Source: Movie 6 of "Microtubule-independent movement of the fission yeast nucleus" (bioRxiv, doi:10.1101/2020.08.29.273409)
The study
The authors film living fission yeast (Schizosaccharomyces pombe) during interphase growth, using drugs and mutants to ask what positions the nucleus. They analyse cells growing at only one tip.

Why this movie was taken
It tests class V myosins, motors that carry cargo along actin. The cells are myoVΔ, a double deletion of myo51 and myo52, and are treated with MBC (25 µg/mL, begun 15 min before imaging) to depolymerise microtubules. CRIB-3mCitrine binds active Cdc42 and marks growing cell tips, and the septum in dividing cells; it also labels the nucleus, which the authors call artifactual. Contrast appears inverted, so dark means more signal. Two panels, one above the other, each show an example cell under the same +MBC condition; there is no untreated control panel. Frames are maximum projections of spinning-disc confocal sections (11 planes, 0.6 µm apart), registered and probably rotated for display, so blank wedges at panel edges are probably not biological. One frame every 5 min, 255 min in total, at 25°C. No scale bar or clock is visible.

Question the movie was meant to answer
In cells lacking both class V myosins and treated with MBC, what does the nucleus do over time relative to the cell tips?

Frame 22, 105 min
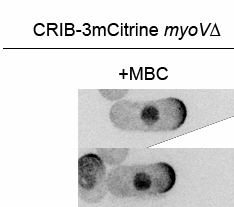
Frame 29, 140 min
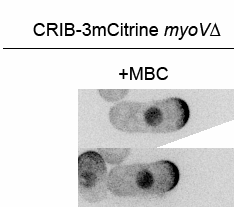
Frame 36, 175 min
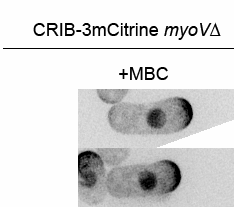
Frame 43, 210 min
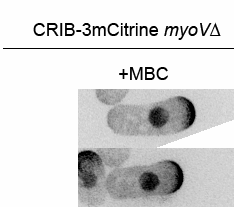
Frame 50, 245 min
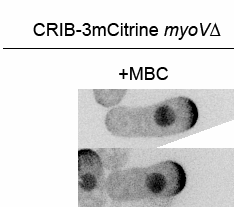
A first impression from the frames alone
Nuclei pass the shoulder into the wider new part: cell geometry may explain part of the off-centre shift. Seen: the growing part becomes wider than the old half, with a notch on one flank marking the transition. The lower nucleus sits beside this shoulder for much of the movie and passes it during its late run; the upper nucleus is ahead of it earlier. Inference: mid-length is not the cytoplasmic mid-volume in a club-shaped cell, so a nucleus held at the centre of volume would look shifted toward the wide growing end. A rough estimate suggests this explains only part of the final displacement to almost two-thirds of length. It could help explain why the shift is stronger than in the even-width wild-type cells with MBC.

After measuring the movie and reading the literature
Wider new ends explain part of nuclear shift
In both filmed yeast cells lacking two actin motors and treated with a microtubule drug, the growing end becomes wider than the old end, so the mid-volume point lies ahead of mid-length; this accounts for roughly a quarter to a half of the nucleus's off-centre position, but neither nucleus stays at mid-volume and both move past it in the last hour.

Two limits first: only projections exist, so volumes assume a round cross-section, and no cylindrical myoVΔ cell is shown, so the decisive comparison could not be made.

The first reader saw two myosin-V-less cells turn club-shaped and asked whether the nucleus looks off-centre partly because length is a poor guide to the middle of the cytoplasm. I segmented both cells in all 52 frames.

The shape is real in 2 of 2 cells. The inherited half stays about 3.6-3.9 µm wide while the new end widens from 3.5-3.65 to 4.35 µm, with a one-sided notch. The upper nucleus is past the notch by about frames 20-32; the lower draws level at 34-44 and then passes. Fig. 4E shows the same outlines without comment.

The geometrical point is right in part. Final position falls from 0.625 to 0.576 (upper) and 0.628 to 0.603 (lower) when expressed by volume. Geometry covers about 48% and 28% of the final offset, and 37% and 47% of the change during the film. A synthetic club shows the method slightly overstates this share.

A nucleus held at the centre of volume is not supported. The upper goes from 0.45 to 0.58; the lower from 0.55 through 0.51 to 0.60. In the last hour both move two to three times faster than mid-volume (22 and 18 versus 10.5 and 6.5 nm/min). In Movie 4, one near-cylindrical wild-type cell keeps its nucleus at 0.72-0.73 of volume, and another stays at 0.21-0.27, with no return to the middle. So a club is not needed for a forward nucleus.

Some results lean the other way. Between frames 28 and 44 volume fraction stays near 0.51-0.54 while length fraction climbs. Net volume change in the lower cell is only 0.04-0.05. In two normal-moving myo52Δ cells, also widened, volume fraction hardly changes, though at 0.56-0.59. Holding a constant share of volume for a time therefore stays open.

That geometry explains a stronger shift than wild type lacks its premise: wild-type cells in MBC reach the same ratio in Fig. 5D, where myoVΔ is not plotted. Seen: shape, positions, speeds. Untested: cause of the widening, and any effect of width on pulling force.

The paper measures tip distances only; I found no width or volume analysis in it or in papers searched. This is a modest caution for length ratios, from two selected cells. A by-product: late in the film both nuclei gain on the growing tip, although net over the film neither exceeds tip growth, as the paper says.

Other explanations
1. Nucleus holds a near-constant share of volume for much of growth (centring or passive carriage). For: plateau in frames 28-44 and near-zero net change in the myo52Δ pair. Against: late run in 2 of 2 cells; for3Δ and scsΔ nuclei fall to 0.30-0.37 of volume in near-uniform cells, so passive carriage is not general; no return to one half in 2 of 2 centrifuged cells. Likelihood 0.13.

2. Segmentation or projection artefact. For: tip glare biases volume fraction by about -0.014 in the synthetic test; blurred object under the lower cell. Against: stable to settings and visible directly in Fig. 4E. Likelihood that the widening is false 0.03; non-circular cross-section untested.

3. Bending or rotation making a one-sided shoulder. Cells bend, but width perpendicular to the curved midline still rises 0.7-0.8 µm. Likelihood as sole cause 0.05.

4. Wider tip gives more cables and a stronger pull. No actin label; not testable. One club-shaped myo52Δ cell (1.07) ends with the nucleus at 0.48 of length, but it belongs to the aberrant-moving class, so it is weak evidence.

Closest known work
Nearest: PMC8015250 (opened by keyword), the published version of the source: same cells and movement, no width or volume correction. Left as new: only the measured widening in two cells and the size of the correction to the length ratio.
PMC3798282 (opened by keyword): model in which tip-signal width sets diameter, with old and new cell parts of differing width. Same kind of shape change; nothing on nuclear position in passages read.
PMC7814194 (opened by keyword): actin-dependent nuclear displacement in arrested mitosis, needing Cdc12 not For3. Similar outcome, other stage and mechanism.
PMC4425460, PMC5863765, PMC9410708, PMC6386405 (openings only): division site, nuclear size, cell centroid; none seen to treat nuclear position by volume in club-shaped fission yeast.
Motegi 2001 and Win 2001, cited by the source for stubby myo52Δ cells, were not opened.

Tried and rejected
Half-level threshold with watershed: usable for the upper cell (final volume fraction 0.56) but merged the lower cell with neighbours. First max-gradient contour pinched at the nucleus, corrected in a check. Notch position before about frame 20 is noise. "Stronger than wild type" not accepted: the two wild-type+MBC examples end at 0.45-0.49 of length, but Fig. 5D cells reach about 0.62. Contours in haloed movies are less exact; Movie 5 aberrant cells and scsΔ contours are roughest, and changes of a few hundredths there are not firm. A speed change at shoulder crossing was not found in the upper cell. The earlier by-eye reading of Movie 4 was replaced by segmentation.

